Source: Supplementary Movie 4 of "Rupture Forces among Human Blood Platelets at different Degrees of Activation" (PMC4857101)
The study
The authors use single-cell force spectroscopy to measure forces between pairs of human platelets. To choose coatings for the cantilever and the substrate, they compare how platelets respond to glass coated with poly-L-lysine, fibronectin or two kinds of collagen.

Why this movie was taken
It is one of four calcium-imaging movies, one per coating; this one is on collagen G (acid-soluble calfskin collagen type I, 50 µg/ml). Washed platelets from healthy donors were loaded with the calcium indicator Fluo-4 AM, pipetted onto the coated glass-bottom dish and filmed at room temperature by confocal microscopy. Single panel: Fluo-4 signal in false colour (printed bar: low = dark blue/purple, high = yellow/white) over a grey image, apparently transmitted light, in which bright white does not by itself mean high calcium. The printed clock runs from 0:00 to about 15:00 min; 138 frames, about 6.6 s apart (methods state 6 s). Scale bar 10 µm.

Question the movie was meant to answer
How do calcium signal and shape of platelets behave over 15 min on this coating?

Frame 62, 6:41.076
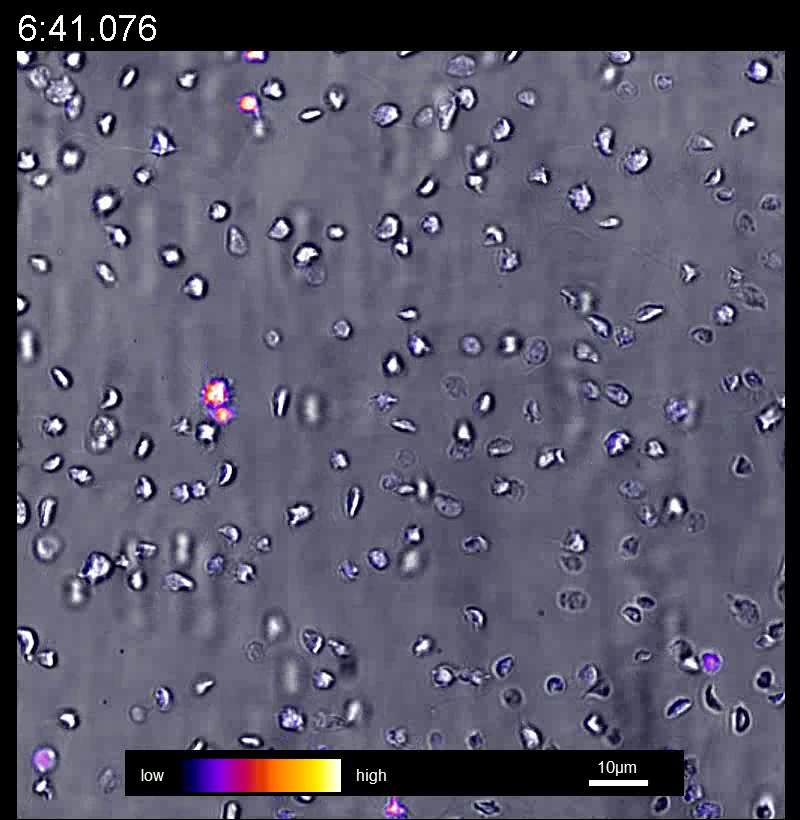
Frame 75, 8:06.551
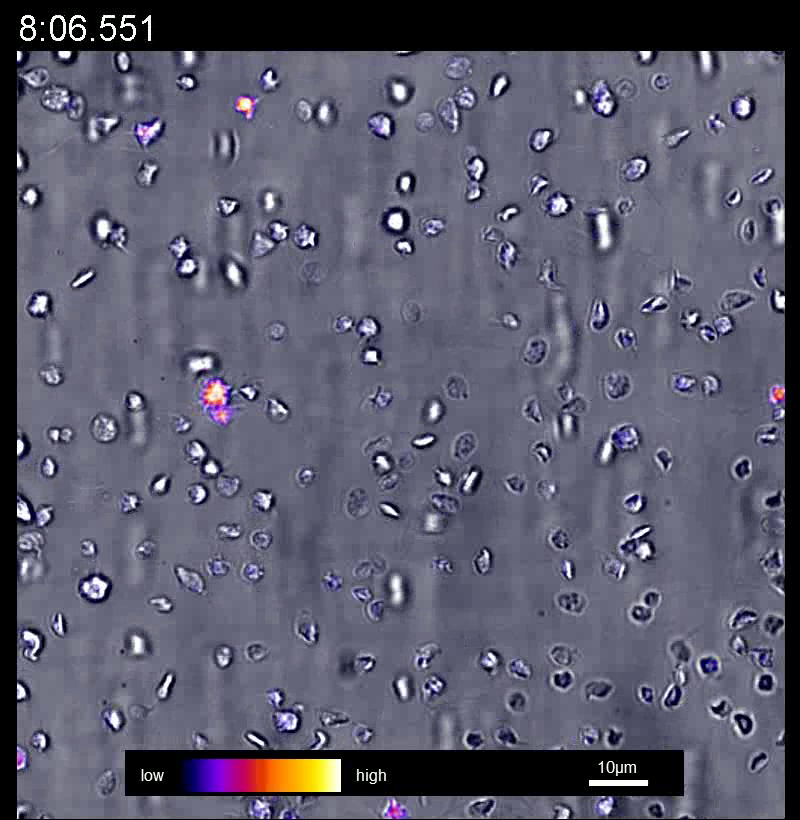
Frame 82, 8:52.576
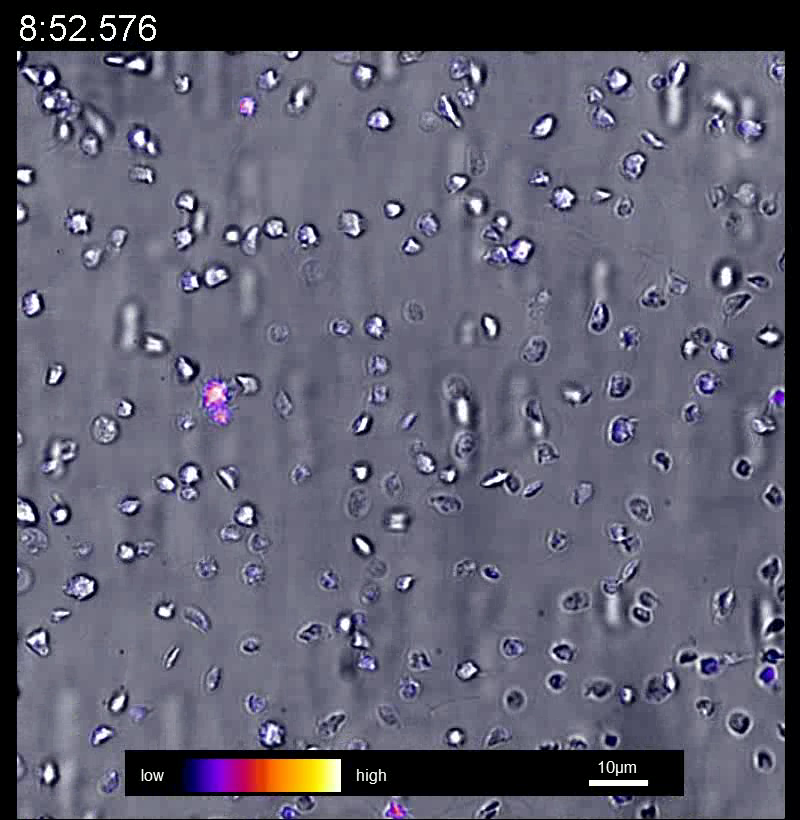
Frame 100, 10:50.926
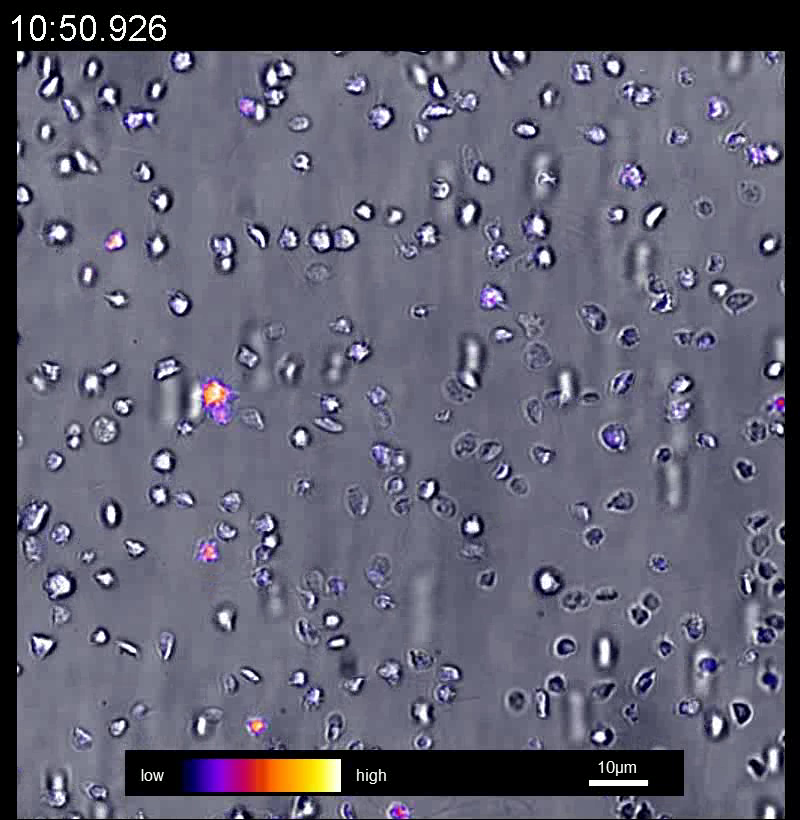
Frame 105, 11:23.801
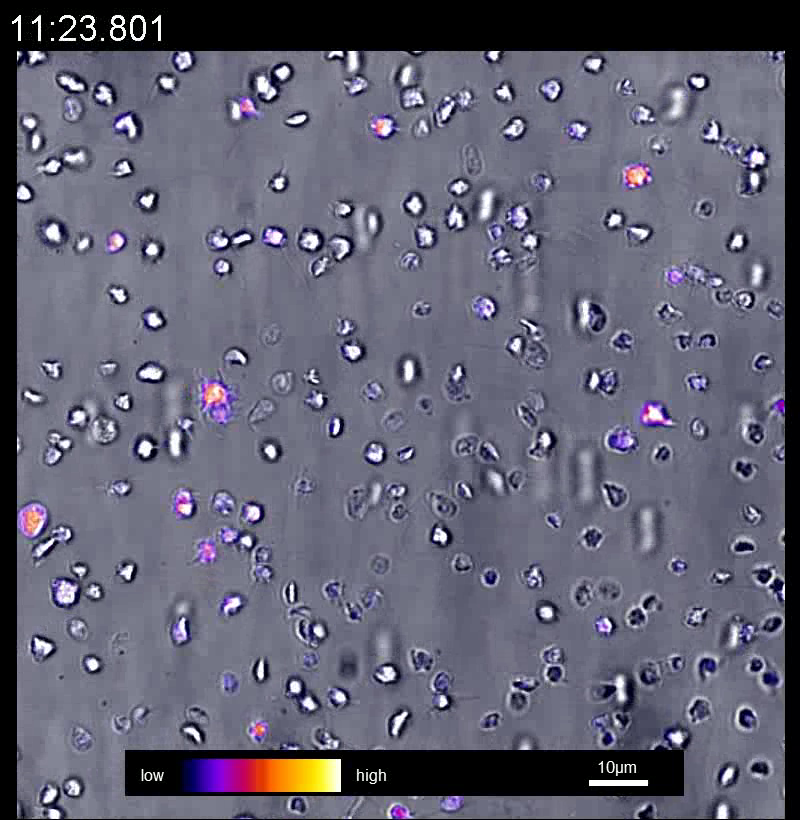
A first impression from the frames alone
Late recruitment may partly be accumulation of cells that stay or return on. Several responders remain or repeatedly become raised for minutes. The small top-left cell is raised in most displayed frames from 6:21 to 15:00, the upper-left cell from 8:59, and the bottom-edge cell is often raised from about 6:00. If activated cells seldom stay at baseline, the raised fraction climbs even at a constant rate of new onsets. The summary's acceleration after 11:00 therefore need not require rising ADP or thromboxane. A latch-like state could come from store-operated entry or a lasting GPVI signalosome.

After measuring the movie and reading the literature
Some platelets stay on, but recruitment also accelerates
On a weakly activating collagen coating about a third of responding platelets (10 of 33) stay calcium-bright for most of the next three minutes, but quiet platelets also begin to respond at a rising rate, so build-up of cells that stay on explains only part of the late increase.

The test that decides this finding came out against its strong form. If activated platelets merely stayed on, the onset rate per quiet cell would be constant. It rises: responders lasting at least three frames begin at 10.8, 11.7, 27.4 and 48.9 per 1000 quiet cells per minute in four successive periods (56 onsets), and under a stricter rule at 2.0, 8.5, 19.6 and 26.9 (31 onsets). A trend test with no chosen cut-off gives p=0.0002 for each. One measurement disagrees: with a high threshold and at least three detections the late-to-early ratio is only 1.4 and not significant. The increase is likely real, its size uncertain.

The observation itself holds. All five named responders persist: the top-left cell is raised in 80 of 80 frames, the upper-left in 55 of 56, the bottom-edge cell in 65 of 69, the star-like cell in 34 of 34 and the merged left pair in 90 of 104. Close-ups show quiet cells brightening and changing shape. Yet they are a minority: 10 of 33 responders, or 7 of 17 under the strict rule, stay raised for most of the following 30 frames, and most tracks are short.

Raised cells go from 5.6 per frame in frames 56-97 to 20.0 in 119-138. The earlier rate held constant, with measured persistence, predicts 9 to 11. Accumulation and settling thus supply roughly 25-40% of the rise. 'Partly accumulation' is fair; 'constant rate suffices' is not. I found no display, focus or codec cause.

Other coatings also have lasting responders: PLL 167 of 186, Horm collagen 57 of 125, fibronectin 26 of 103. A rising onset rate is not clearly shared: it falls on PLL and fibronectin, and on Horm collagen rises 1.5-fold by one rule and is flat by the other. With one movie per coating and different display scaling, this comparison is suggestive only.

What raises the rate is untested. Apparent clustering near active cells disappeared when probable self-neighbours were removed. Contact time could not be measured: responders and controls had equal apparent dwell with an unreliable tracker. Bulk mediators remain possible. Orai1 entry and a lasting GPVI complex are inference.

The paper reports delayed, minimal calcium on collagen G, shows stills, low spreading force and weak spreading, but no persistence or rates in the parts inspected. Brief and sustained calcium in single platelets, and slow prolonged GPVI signals, are published. What remains new is a modest measurement in one field of view.

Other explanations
(1) Pure accumulation at a constant per-cell onset rate: p=0.0002 against, predicted 9-11 versus 20.0 raised; the high-threshold track ratio of 1.4 (ns) speaks for it. About 7%. 
(2) Longer contact of settled cells raises each cell's onset rate: many late responders are visibly present 10-20 frames earlier, and cells resident at least 40 frames rise from 4 to 14-18. But the backward tracker gave responders and controls the same median dwell (4 versus 4 frames late, 2 versus 3 early): no support, and unreliable. About 45% as main driver of the rising rate. 
(3) Diffusible ADP/thromboxane: local clustering of onsets (66 versus 85 px, p=0.015) vanished after excluding cells within 25-35 px that may be the same cell (p=0.08-0.69); bulk build-up not excluded. Onset rate does not rise on PLL or fibronectin, though PLL has most responders, which does not favour a general bulk effect. About 25%. 
(4) Threshold, focus or display drift: checks negative; about 5%. Flicker and lost links can count one cell twice. 
(5) Photo-exposure: not testable here, but the same nominal imaging gives no rise on PLL or fibronectin. 
(6) Dead or dye-loaded cells: named cells brighten from a quiet state and change shape, against.

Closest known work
Nearest, opened in passages: PMC8608364, review: individual platelets show transient spikes, irregular spike trains or sustained calcium, sustained by STIM1/ORAI1 entry. Same: brief and lasting responders coexist; differs: procoagulant context, no onset rates on collagen G. 
PMC8762394 (opened in passages): GPVI agonist gives slow, prolonged calcium; it cites slow-onset single-platelet traces on collagen (Van Kruchten 2012, not opened). Differs: population assay in suspension. 
PMC7272428 (opened in passages): sensitive platelets recruit others after convulxin; droplets, integrin and P-selectin endpoints, no calcium. 
PMC4411076: abstract listing only, platelets on collagen gels of different stiffness. 
Left as new: only the measured split, in one movie, between lasting responders and a rising per-cell onset rate.

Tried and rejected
Local clustering: p=0.015 lost after excluding self-neighbours. Codec cycle: no correlation. Dwell time: tracker too poor, responders equal controls. First cell count merged neighbours and was replaced by peak counting, which still misses a few cells and marked border artefacts, so borders were cropped. The strict onset rule looks back less far in the first 30 frames and may undercount in crowded fields, especially PLL and Horm. Roaming or lost cells may be counted again as new.

